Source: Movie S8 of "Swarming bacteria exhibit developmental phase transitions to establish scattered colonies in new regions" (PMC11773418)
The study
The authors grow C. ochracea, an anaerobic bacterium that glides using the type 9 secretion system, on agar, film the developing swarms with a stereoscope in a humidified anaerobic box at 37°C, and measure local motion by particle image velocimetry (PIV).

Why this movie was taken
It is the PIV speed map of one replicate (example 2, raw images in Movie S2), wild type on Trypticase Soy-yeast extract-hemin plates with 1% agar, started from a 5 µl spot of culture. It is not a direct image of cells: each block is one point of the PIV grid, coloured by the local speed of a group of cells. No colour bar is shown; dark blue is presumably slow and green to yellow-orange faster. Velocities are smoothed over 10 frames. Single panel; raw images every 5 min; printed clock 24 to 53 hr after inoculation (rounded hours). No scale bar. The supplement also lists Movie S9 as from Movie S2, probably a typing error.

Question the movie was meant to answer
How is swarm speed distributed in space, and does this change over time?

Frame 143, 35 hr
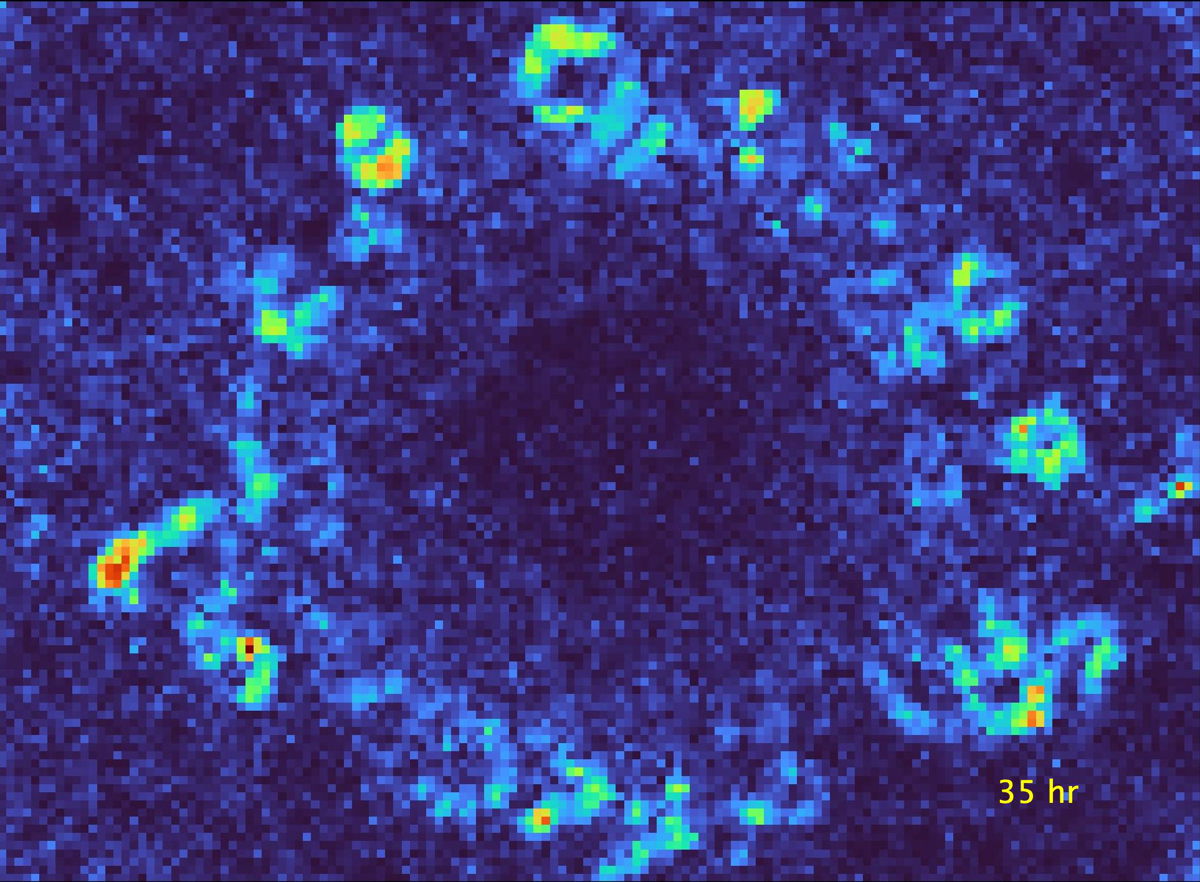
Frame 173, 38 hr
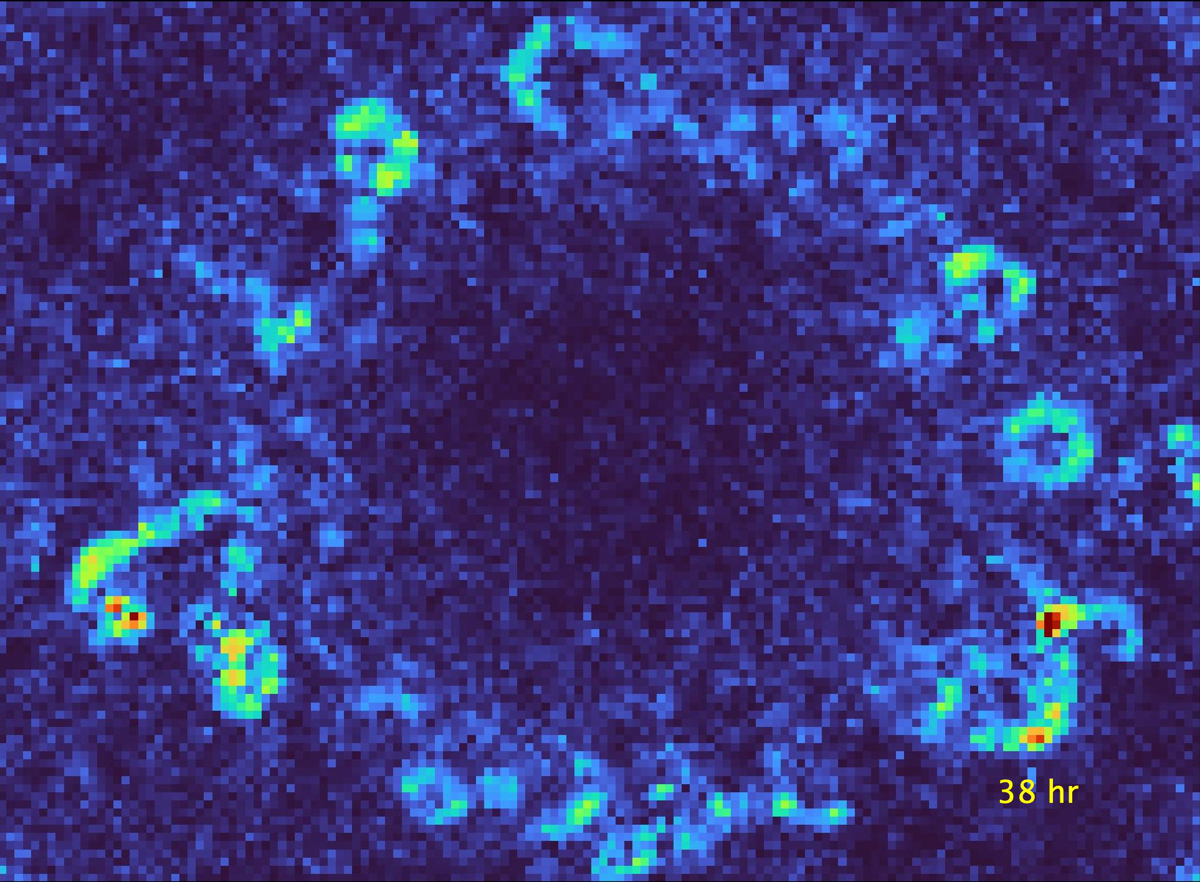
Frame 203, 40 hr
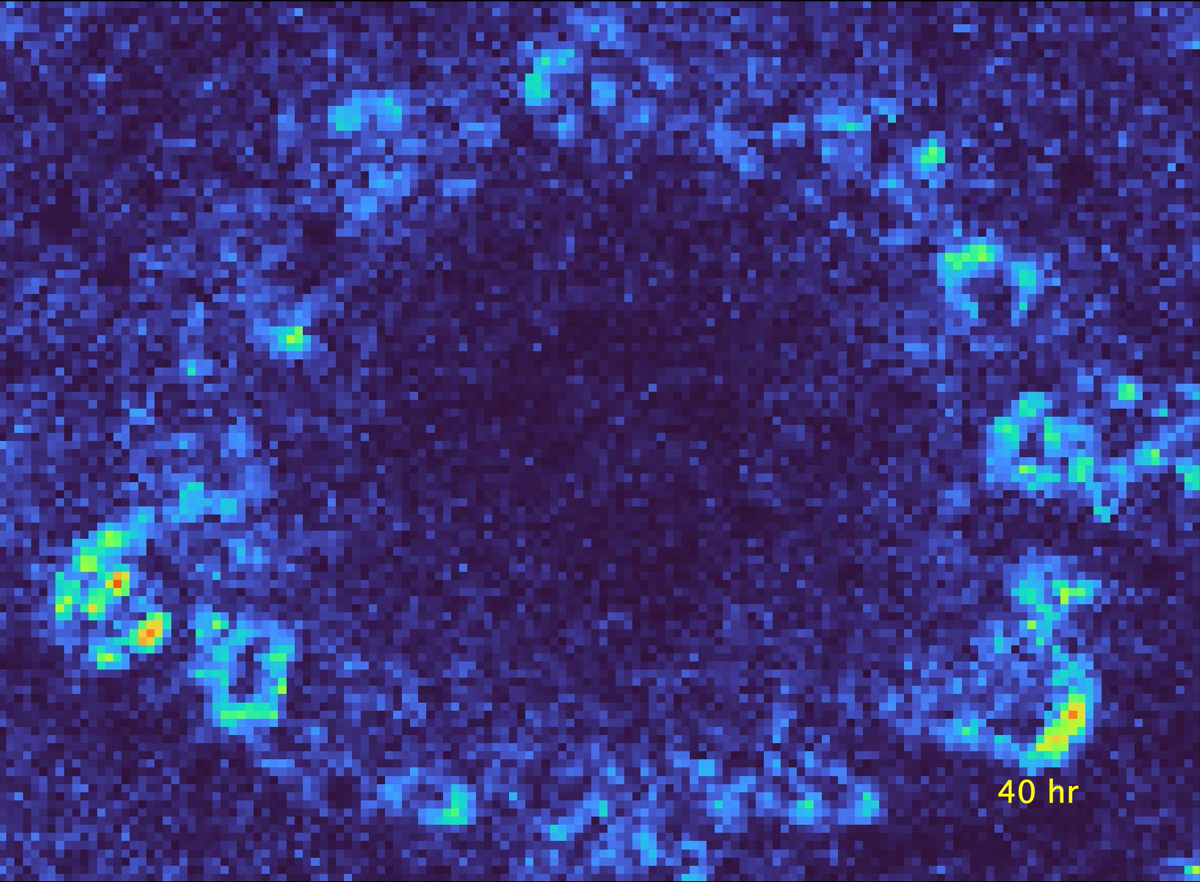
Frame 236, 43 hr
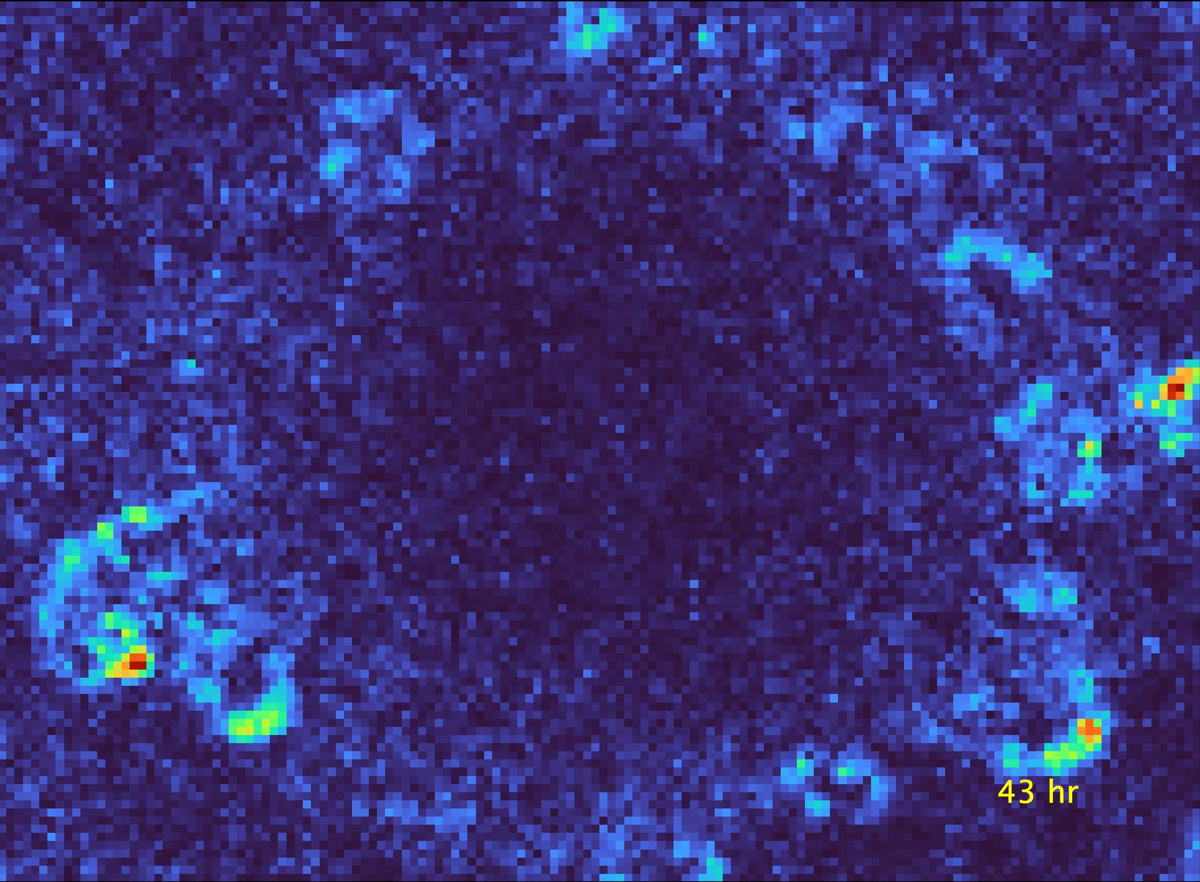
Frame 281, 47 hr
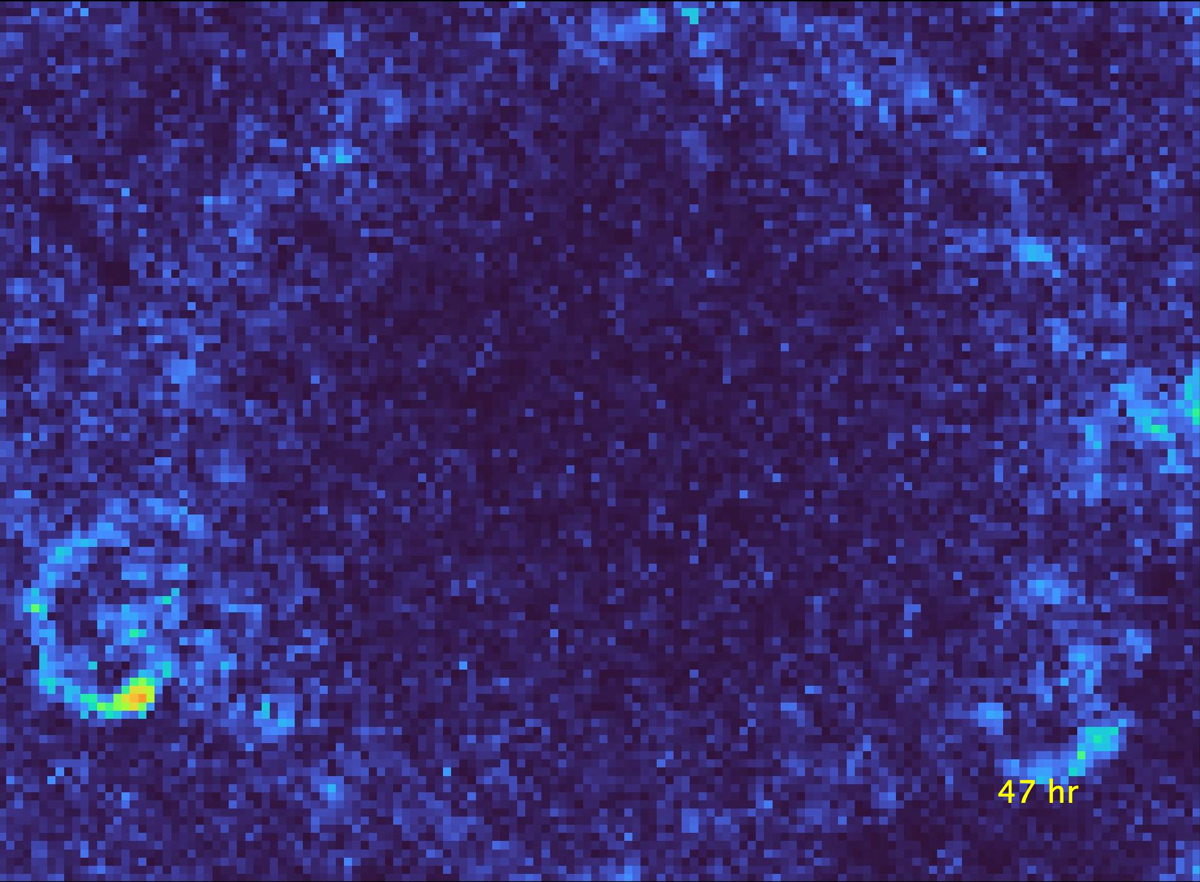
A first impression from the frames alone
A second loop opens inside the first arc, as if one site launched two bands in succession. Seen: a compact fast group appears inside the hook near frame 173, the site becomes multi-spotted, forms a ring near frame 226, and the inner loop then meets the older outer arc by frame 281. The notes report that, in the raw images, both spread from around a new dense clump. Inference: a dense clump may act as a reservoir or repeated source of motile bands, not only as a terminal stalled state. The junction band also sweeps from a dense mass, which fits. This would change the reading that clumping simply ends swarming.

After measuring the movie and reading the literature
Second ring forms before clump, not from it
At one site in one swarm of a gliding oral bacterium, a second ring of moving cells opened inside an older curved band, but it grew from a faint spot roughly 1.5 to 2.5 hours before the dense clump was clear, so the clump did not launch both bands.

What could not be tested comes first: cells are unlabelled, so nobody can say from these movies whether clump cells enter a later band, and the event was followed at one site in one of three swarms.

The first reader saw a second fast loop open inside a hooked band on the left flank and suggested that a dense clump there launched two bands in turn. The loop is real. The speed map shows a compact spot at frames 165-173 that becomes a ring by about 226, and the raw movie shows the same ring without drift.

The order of events goes against the launch idea for both named bands. The outer band is the tip of a projection that travels in from the upper right and passes by at frames 96-152. The inner ring begins as a faint spot and opens around one point; its edges extrapolate back to frames 153-164 in six of six directions. At that time the clump site is at background. It rises weakly at 175-180, as the ring's lower edge arrives, and clearly at 190-194, so the ring leads by roughly 1.5-2.5 hours. The clump lies on the ring's edge, not at its centre, where that edge meets the hook's faint tail. The clump then brightens overall, with one small dip at 236-250.

A later, lower arc is less clear. Traced back, it crosses the clump site at about 192-194 in two directions, and points to frame 161 in a third. This fits a front that passed as the clump appeared. But the arc is faster than the ring had been (0.69 against 0.52 px/frame), is attached to the clump's edge at 208-217, and gives strong outward tracks centred on the clump. Some contribution from the clump is possible, about 30%.

The inner ring's upper side fades short of the outer arc; the closed outline at 281 is hook tail plus lower arc.

Across three swarms, a search that detects this ring found 36 expanding events, 9 with dense centres; the time-reversed control gave 10 dense of 16, so there is no excess. The search is coarse and found nothing in one replicate.

The paper reports fireworks, merging waves and dense regions becoming microcolonies; its figures for this replicate skip 38-47 h. Aggregates near stream crossings are known in Myxococcus. What remains is one ordinary firework inside a wave, with a clump where they met. Cause is untested, and there is no support here for changing the view that clumping ends swarming.

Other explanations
(1) Clump as reservoir that launched both bands (first reader). For: the final bands surround it; the lower arc touches it at 208-217. Against: the outer arc and the inner ring both precede it (2 of 2 bands). About 3%.

(2) Clump fed only the later lower arc. For: the attachment; strong outward tracks from the clump at 192-199; a speed mismatch with the ring; a dip 22.6 to 20.5 at 236-250. Against: the arc's track starts at the clump site as the clump is only appearing, or earlier, so there is no stored mass to release; the dip comes after the arc has moved away. About 30% for some contribution.

(3) Inner ring is a folded or shed piece of the hook. For: the seed lies about 25 px behind the tip; the hook's tail curls under it from about 168. Against: no continuous link at 140-166 and it opens in all directions. About 15% for a fold; cells left behind and regrown cannot be excluded.

(4) PIV artefact. Against: plain in background-subtracted raw frames. Under 2%.

(5) Clump grows from a microcolony too faint to see earlier. Site at baseline to frame 170, but a few cells would be invisible. About 15%.

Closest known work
PMC11773418 (source, opened): same fireworks, waves, merging and microcolonies; differs in not following one site or the order ring, meeting, clump.

PMC10654071 (nearest other paper; opened, passages): in Myxococcus xanthus, intersections of cell streams raise density and initial aggregates often appear nearby; some aggregates later disperse. Same: aggregate at a crossing of moving streams. Differs: other species, starvation development, reversing cells. Left as new: one example of this order of events in a C. ochracea swarm, cause untested.

PMC8481357 (opened, passages): Flavobacterium johnsoniae microcolonies form, merge and later (>15 h) disperse into single cells. Makes the reservoir idea plausible in a related glider; differs: under oil on glass, moving balls rather than bands.

PMC9200279 (abstract opening only): Bacillus subtilis swarm-to-biofilm transition.

PMC10434198 (abstract opening only): C. gingivalis swarms carrying phage; not about ring launch.

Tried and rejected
First automatic track of the downward front locked onto the clump ('down_post') and was discarded; redone with the outermost peak. In a check the 60-degree track failed (slope -0.026) and is not used.

First clump survey (175, 161 and 130 clumps in S2, S1, S3) found 0 late coherent emissions, but the known ring was not shown to pass its four-adjacent-sectors rule, so that zero is not evidence.

A slower survey gave no output. The calibrated one finds the known ring (5-6 of 8 directions) and gives 2 of 8 at the hook clump. It found 13, 0 and 23 outward events in S2, S1, S3: 17 of 36 began in dim spots (<3 grey units), 10 in between, 9 in dense ones (>8). Its time-reversed control gave 4, 1 and 11 events, 10 of 16 dense, so the 9 dense-centred events are no more than false positives would give; they were not checked one by one. Finding none in S1 shows it can miss rings.

